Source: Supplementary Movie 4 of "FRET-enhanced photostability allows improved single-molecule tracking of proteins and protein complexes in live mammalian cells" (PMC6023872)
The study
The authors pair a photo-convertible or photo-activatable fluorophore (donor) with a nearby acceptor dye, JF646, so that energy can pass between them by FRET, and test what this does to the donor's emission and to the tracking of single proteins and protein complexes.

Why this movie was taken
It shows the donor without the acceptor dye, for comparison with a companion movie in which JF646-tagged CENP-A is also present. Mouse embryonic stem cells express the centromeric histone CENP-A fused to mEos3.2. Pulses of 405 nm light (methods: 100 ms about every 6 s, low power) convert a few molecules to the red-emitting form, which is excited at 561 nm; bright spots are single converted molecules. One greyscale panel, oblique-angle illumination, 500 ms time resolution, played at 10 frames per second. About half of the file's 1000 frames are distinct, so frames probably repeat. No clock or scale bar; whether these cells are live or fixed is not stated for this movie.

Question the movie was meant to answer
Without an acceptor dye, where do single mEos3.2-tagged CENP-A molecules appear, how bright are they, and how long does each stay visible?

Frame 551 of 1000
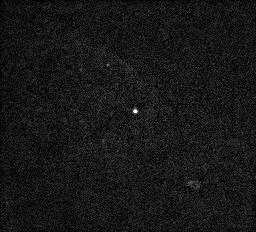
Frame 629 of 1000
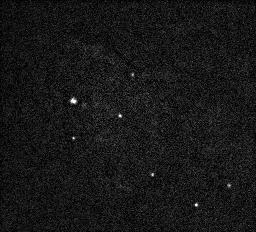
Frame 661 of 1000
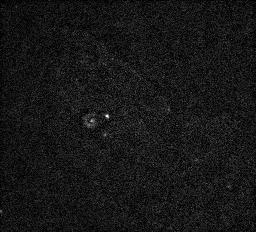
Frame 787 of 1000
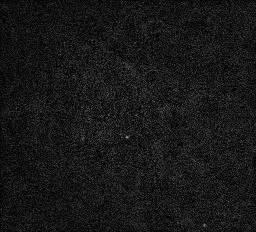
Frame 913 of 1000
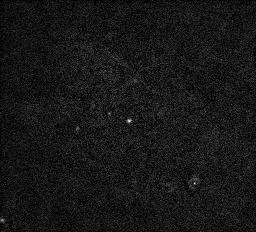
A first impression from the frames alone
Recurring CENP-A sites seem too steady for live chromatin, which may settle the live-or-fixed question. Seen: the spot at the lower edge of the upper group has the same position in the sheets at 628, 713, 770, 827 and 856, to about a tenth of a spot width, over about 57 s at the stated timing. The lower-region site is equally steady at 243, 257 and 286, and the cell's faint arc barely changes all movie. Known: in live nuclei, centromeres usually move by a noticeable fraction of a diffraction-limited spot within a minute, and the nucleus can also drift or rotate. Inference: steadiness in both cells points to fixed cells, or to very constrained chromatin. One steady spot could be a contaminant on the glass; several in two cells are harder to explain that way. The notes leave live or fixed undecided, but this movie may contain the answer.

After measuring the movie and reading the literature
Steady CENP-A spots: the cells were fixed
Two of the three named recurring spots hold still to about measurement error, and the paper's supplementary table explains why: these cells were chemically fixed.

The first reader saw CENP-A spots returning at the same place and suspected fixed cells. The suspicion is right, but the paper already says so, and the movie alone would not have settled it.

Two of the three named sites are steady. The clearest, at the lower edge of the upper cell, returns 43 times in 66 seconds. Its scatter is 13-14 nm per axis, and the distance between sightings is the same after half a second as after a minute. This equals the 15 nm precision the authors report. The distant site scatters by 16-18 nm over shorter lags. The centre site is not one fixed point: its bursts differ by up to roughly half a pixel.

The wider test came out against a simple claim. Giving each site one vote and no tight radius, only 7 of 58 sites stay within 50 nm at 30-60 seconds, compared with 31 of 42 on glass. CENP-A molecules crowd into clusters, so neighbours lighting up in turn could explain this, but I could not separate that from slow motion. An earlier count of 20 tight sites is weak evidence too, since the same rule finds 8 in the live movie.

Short times separate the movies better. Within a second, 111 of 141 sites here stay within 50 nm, 119 of 164 in the companion CENP-A movie, and 89 of 106 on glass. Only 2 of 37 do in live CHD4 cells. CHD4 is a different protein on another microscope, and that movie has drift I could not remove, so it is a qualitative control. A live CENP-A control does not exist among these movies. Of six sites fitted for drift, none shows clear drift, but rotation was not tested.

The paper supplies the answer. Supplementary Table 1 lists the Figure 4 experiment as 'Fixed', in PBS. The text links this movie to Figure 4d, and Methods give 15 minutes in 4% formaldehyde. The table does not name the movie itself, which is why I say about 97%.

Seen: steadiness of two sites, and short-lag steadiness in both cells. Untested: that fixation is the cause, and whether the lower-edge site is one blinking mEos3.2 molecule or a contaminant. Repeated blinking of mEos3.2 is known. The only addition to the source paper is a displacement check. The movie should not be used to infer how still centromeres are in living cells.

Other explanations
1. Live cells with very constrained centromeric chromatin. For: the title says live; 7/58 sites under 50 nm at 30-60 s is not glass-like. Against: table and Methods say fixed; one site is flat for 66 s. Pixels alone do not exclude it. About 2-3%.
2. Contaminant at the lower-edge site. For: sharp, nearly constant brightness, longer than plotted continuous tracks. Against: lies at the edge of the emitter group and blinks. About 20% for that site; untested.
3. Several molecules of one centromere. Against at the lower edge: no scatter beyond precision, while Fig. 4c clusters are a few hundred nm long; about 10%. Favoured at the centre site.
4. Compression freezing the picture. Against: no duplicate frames, normal scatter between separate bursts. About 1% here; some Movie 3 sites, with 3-4 nm SD, may be affected.

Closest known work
Nearest: PMC6023872, the source (opened). Same: states the cells behind Fig. 4 were fixed and gives 15 nm precision. Differs: it plots no displacement against lag for recurring sites; that check is all that is left, and it is not a new biological result.
PMC7536177 (opened, passages): mEos3.2 gives repeated detections with blinking over seconds, little changed by PFA. Differs: supported bilayers.
PMC5072619 (opened, passages): subdiffusive single-nucleosome motion in living human cells. Differs: live cells, 50 ms frames.
PMC10603262 (abstract only): chromatin motion spreads localisations in live-cell PALM.

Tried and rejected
Loose linking (480 nm) showed growth to 115-121 nm beyond 16 s, partly by joining neighbours; kept as contrary evidence. The 50-nm census was dropped as proof because it also finds 8 sites in live Movie 3. Pooled background-subtracted pairs looked glass-like to 40 s (38 against 33 nm) but are dominated by sites with many localisations; with one vote per site, Movie 4 is 144 nm at 15-30 s against 38 nm on glass. Pooled separation also rose to 79 nm at 40-80 s and 223 nm at 125-225 s. Correlated drift, the reader's refuting test: of 6 sites fitted, none exceeds about 2.2 SE; the fits use a 0.6-px radius, which limits large drift, and rotation was not tested. First registration script failed. Live Movie 3 decorrelated and its injected-shift check failed, so its field drift could not be removed. No clear 405 nm pulse period was found. Cannot be run here: live CENP-A control, fixed CHD4 control, single-molecule identity, sites on bare glass in this dish. Searches found no directly matching live ES-cell centromere measurement.

